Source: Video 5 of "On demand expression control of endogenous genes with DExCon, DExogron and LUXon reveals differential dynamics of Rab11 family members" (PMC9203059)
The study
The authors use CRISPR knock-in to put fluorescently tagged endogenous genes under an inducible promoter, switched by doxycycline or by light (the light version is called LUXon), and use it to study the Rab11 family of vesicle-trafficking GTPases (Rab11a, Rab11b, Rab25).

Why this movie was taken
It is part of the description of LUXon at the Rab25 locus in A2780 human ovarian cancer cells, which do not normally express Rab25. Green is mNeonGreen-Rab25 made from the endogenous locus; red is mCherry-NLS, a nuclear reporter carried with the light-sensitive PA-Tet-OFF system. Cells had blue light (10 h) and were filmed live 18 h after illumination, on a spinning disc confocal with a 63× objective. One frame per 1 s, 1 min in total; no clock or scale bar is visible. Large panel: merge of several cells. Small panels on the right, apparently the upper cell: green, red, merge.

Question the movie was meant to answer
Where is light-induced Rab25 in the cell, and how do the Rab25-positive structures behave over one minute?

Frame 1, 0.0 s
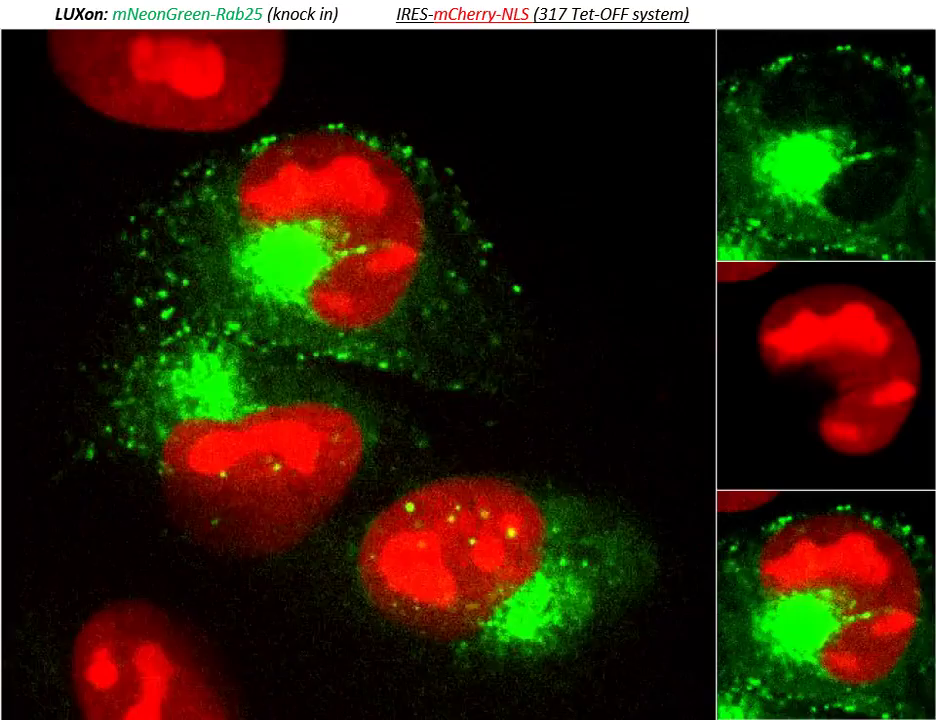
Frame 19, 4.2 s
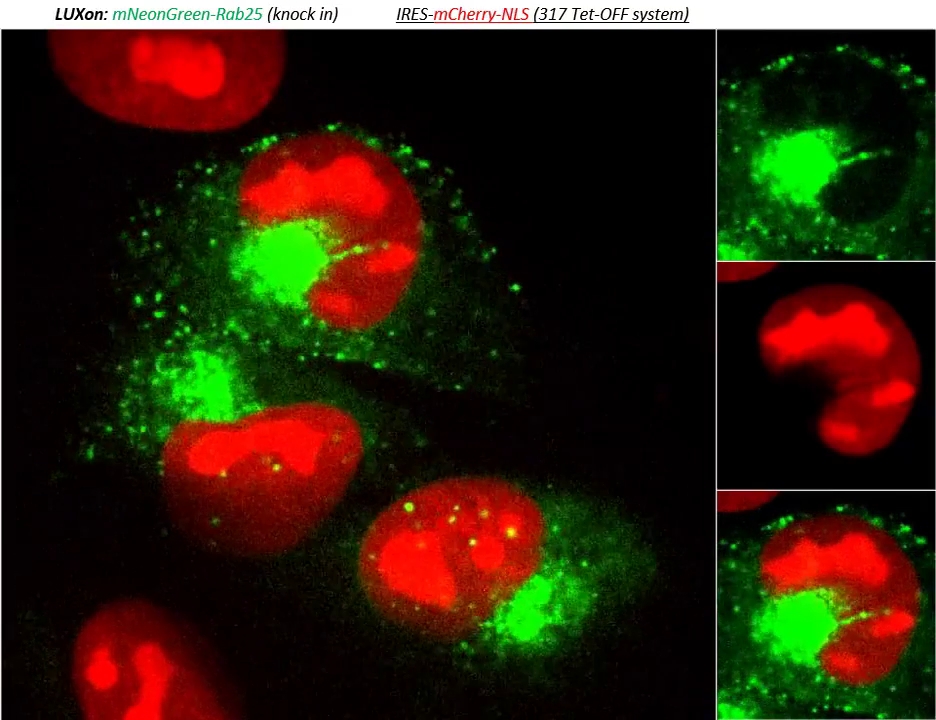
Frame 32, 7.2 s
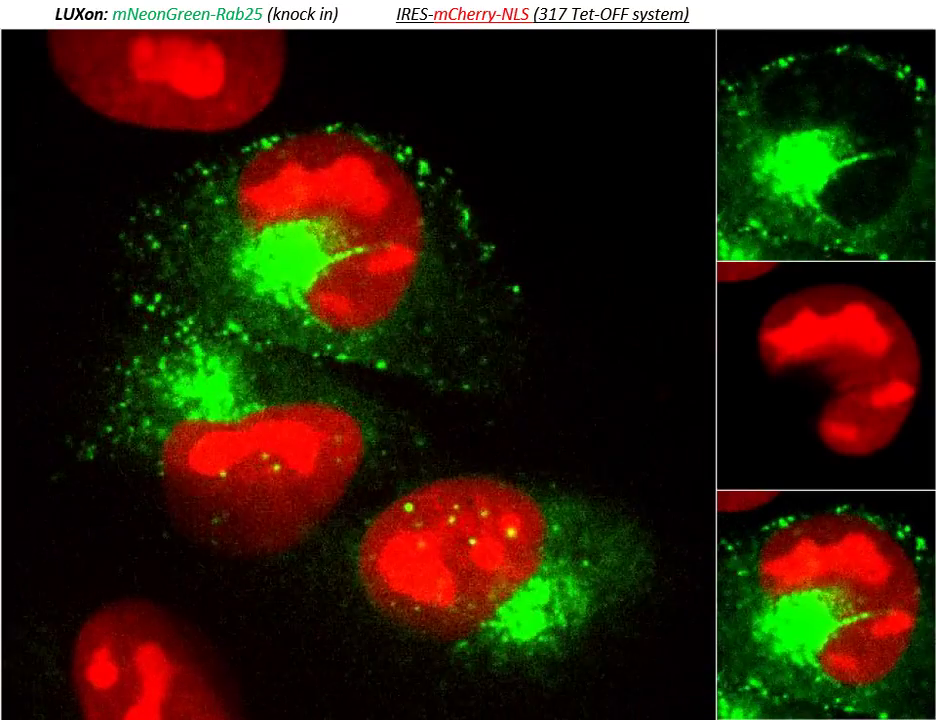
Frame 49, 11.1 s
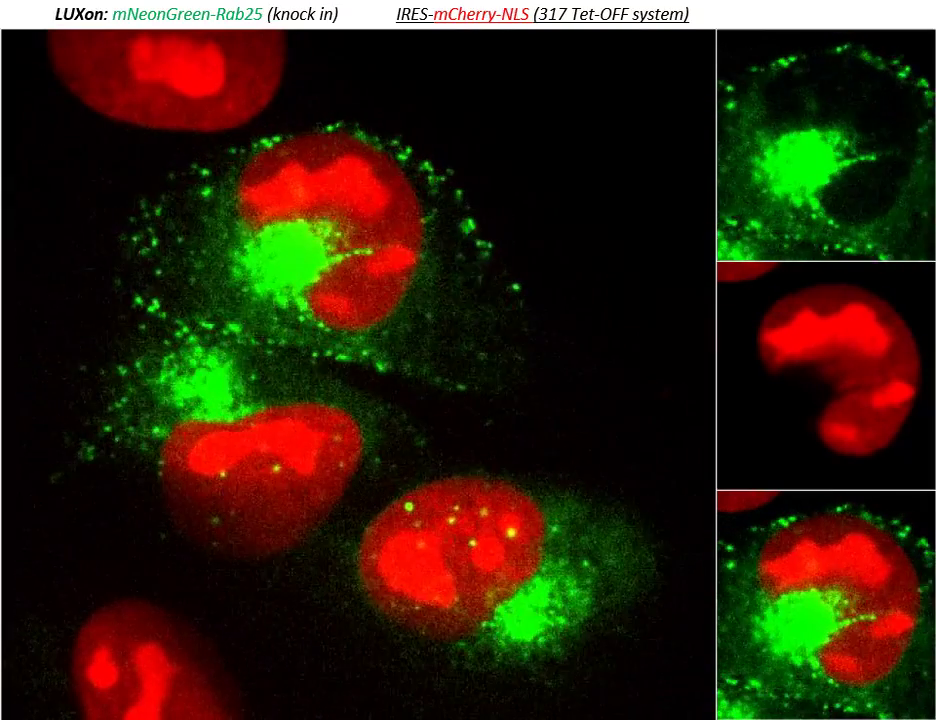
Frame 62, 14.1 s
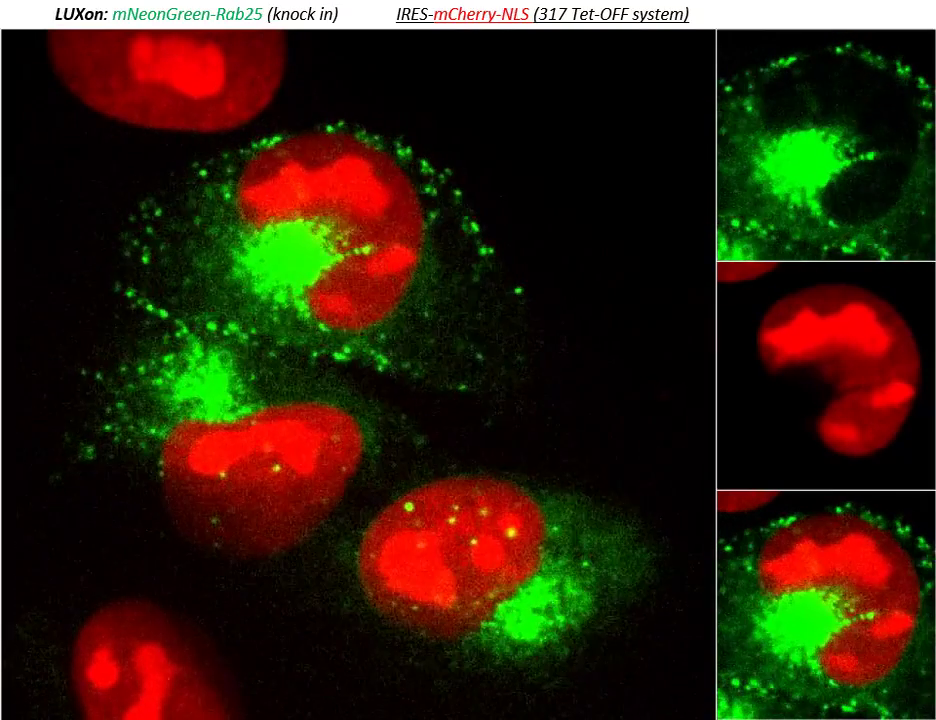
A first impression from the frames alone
Stationary Rab25 spots in nuclear outlines lie near nucleolar borders and are most numerous in the lower-right cell. Seen: small spots hold their places for the whole minute while cytoplasmic carriers rearrange. The two main spots in the middle nucleus lie at the edge of its large nucleolus-like body, and the lower-right nucleus has several spots around and between its bright bodies. The two cells without visible Rab25 lack such spots, and the upper cell, with abundant Rab25, lacks comparably bright ones. Spot number therefore does not simply follow the amount of Rab25. Inference: these could be Rab25 membranes in narrow invaginations near nucleoli, intranuclear tagged protein, or vesicles immobilised on the nuclear surface. No single-channel view of these nuclei is shown, so a coincident mCherry or autofluorescent body cannot be fully excluded.

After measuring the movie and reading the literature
Still Rab25 spots lie within two nuclear volumes
In two of three Rab25-making cells in one field, bright Rab25 spots stayed almost still for a minute and appear to lie at mid-depth in the nucleus; the paper already reports these slow vesicles as close to the nucleus, and no preference for nucleoli was detected.

Rab25 normally marks recycling endosomes that cluster near the nucleus and travel outward. In this field, two of three expressing cells also carry bright Rab25 spots inside the nuclear outline. What could not be tested comes first: there is no independent field, no untagged control at this magnification, and no envelope marker.

The stillness is real. All eight tracked bright spots last through 62 distinct images and wander only 0.07-0.15 µm; relative to the nucleus, mean squared displacement at 30 s is 0.006-0.047 µm². Detections persisting over 90% of the minute make up 19-24% inside these two outlines and 0-5% in cytoplasm. But most weak detections there are not persistent, and two tracked cytoplasmic spots are just as still.

The spots are absent from both Rab25-negative nuclei, one with similar mCherry. Spot number does not simply follow Rab25 amount, a weak statement from three cells, one nucleus being partly covered by its Rab25 cluster.

The nucleolar claim is not supported. Some spots touch a bright body, but nine spots are no closer to borders than random points (P 0.74-0.83). An apparent enrichment at one threshold did not survive other masks. With nine spots a weak preference could be missed.

Depth matters most. Video 6 rotates a z-stack of the same cells. Reconstruction puts the eight brightest spots over these nuclei at mid-depth, and nine prominent ones mostly 1 µm or more from both faces, while four fainter ones lie at a face. Against this, only 14 of all 30 detections are mid-depth, axial blur is as large as the margins, and the brightest spot extends to one edge in the published YZ section. The XZ section shows spots embedded in red. Stillness and depth come from different recordings, matched by sight.

The source paper reports the core finding: less mobile Rab25 vesicles "in close proximity of the nucleus", with a kymograph, attributed to steric blocking. That suits the surface spots. For the bright mid-depth spots I infer narrow envelope invaginations or intranuclear protein bodies; neither was tested, and sub-resolution tunnels would escape the red-exclusion test. Rab7 endosomes in invaginations near nucleoli and static endosomes on the envelope are already described; I found no Rab25 case in print.

Verdict: the still spots are real and already published; nucleolar placement is unsupported; depth suggests, at about 0.45, an amendment to the authors' explanation in two cells.

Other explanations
1. Vesicles trapped above or below the nucleus (the authors' steric block). For: surface-class spots exist (16 of 30 detections near or beyond a face) and the text says so. Against: the eight brightest measure mid-depth, and Fig 3H XZ shows spots in the red. For the bright spots 0.2, including envelope-docked endosomes.
2. Endosomes docked on the envelope. For: such endosomes are largely static. Against: in that study they sit at the top or bottom of the nucleus. Within the 0.2 above.
3. Autofluorescent bodies or mCherry bleed. For: no untagged or unilluminated control at this magnification, and red at spot cores is slightly above simulation. Against: absent in 2 of 2 Rab25-negative nuclei. 0.1.
4. Nucleolus-associated structures as a rule. Against: no enrichment, though n = 9 has little power. 0.05; overlaps with the nuclear-volume reading.
5. Codec, repeated-frame or drift artefact. Against: spots recur in a separate z-stack; nuclear drift is at most about 1.6 px. Below 0.01.

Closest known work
PMC9203059 (source, read in passages): same spots and immobility; differs in placing them near the nucleus and blocked by it. Nearest known result.
PMC5362417 (opened in passages): Rab7 late endosomes in nuclear envelope invaginations, often close to nucleoli, in about 35-45% of cells; Rab5a not seen there. Closest to the mid-depth reading; differs in Rab7, not Rab25.
PMC4579783 (opened): nuclear envelope-associated endosomes with Pseudomonas exotoxin A, largely static, at least threefold slower than cytoplasmic ones; differs in early-endosome identity, top/bottom location, no Rab25.
PMC12227070 (opened in passages): later Rab25 DExCon A2780 study; passages found describe no nuclear spots.
PMC8363911 and PMC11189978 (abstracts only): late endosomes entering the nucleoplasmic reticulum; RAB5 nuclear-associated endosomes.
Left as new: only the mid-depth measurement for bright Rab25 spots in two nuclei, which Fig 3H already displays.

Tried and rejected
Nucleolar enrichment: one run at threshold 225 gave P near 0 for the lower-right spots, most likely because spot signal leaked into the red mask; thresholds 240 and 250 did not repeat it (P 0.93, 0.94), nor did a mask with morphological opening (P 0.74-0.83). A green DoG of 73 in the top-cell box lay outside the eroded nuclear mask, where the maximum is 1.0. Red exclusion at spots: none found; chroma subsampling weakens this test. Videos 1, 7 and 8 were only inspected by eye and are unsuitable.

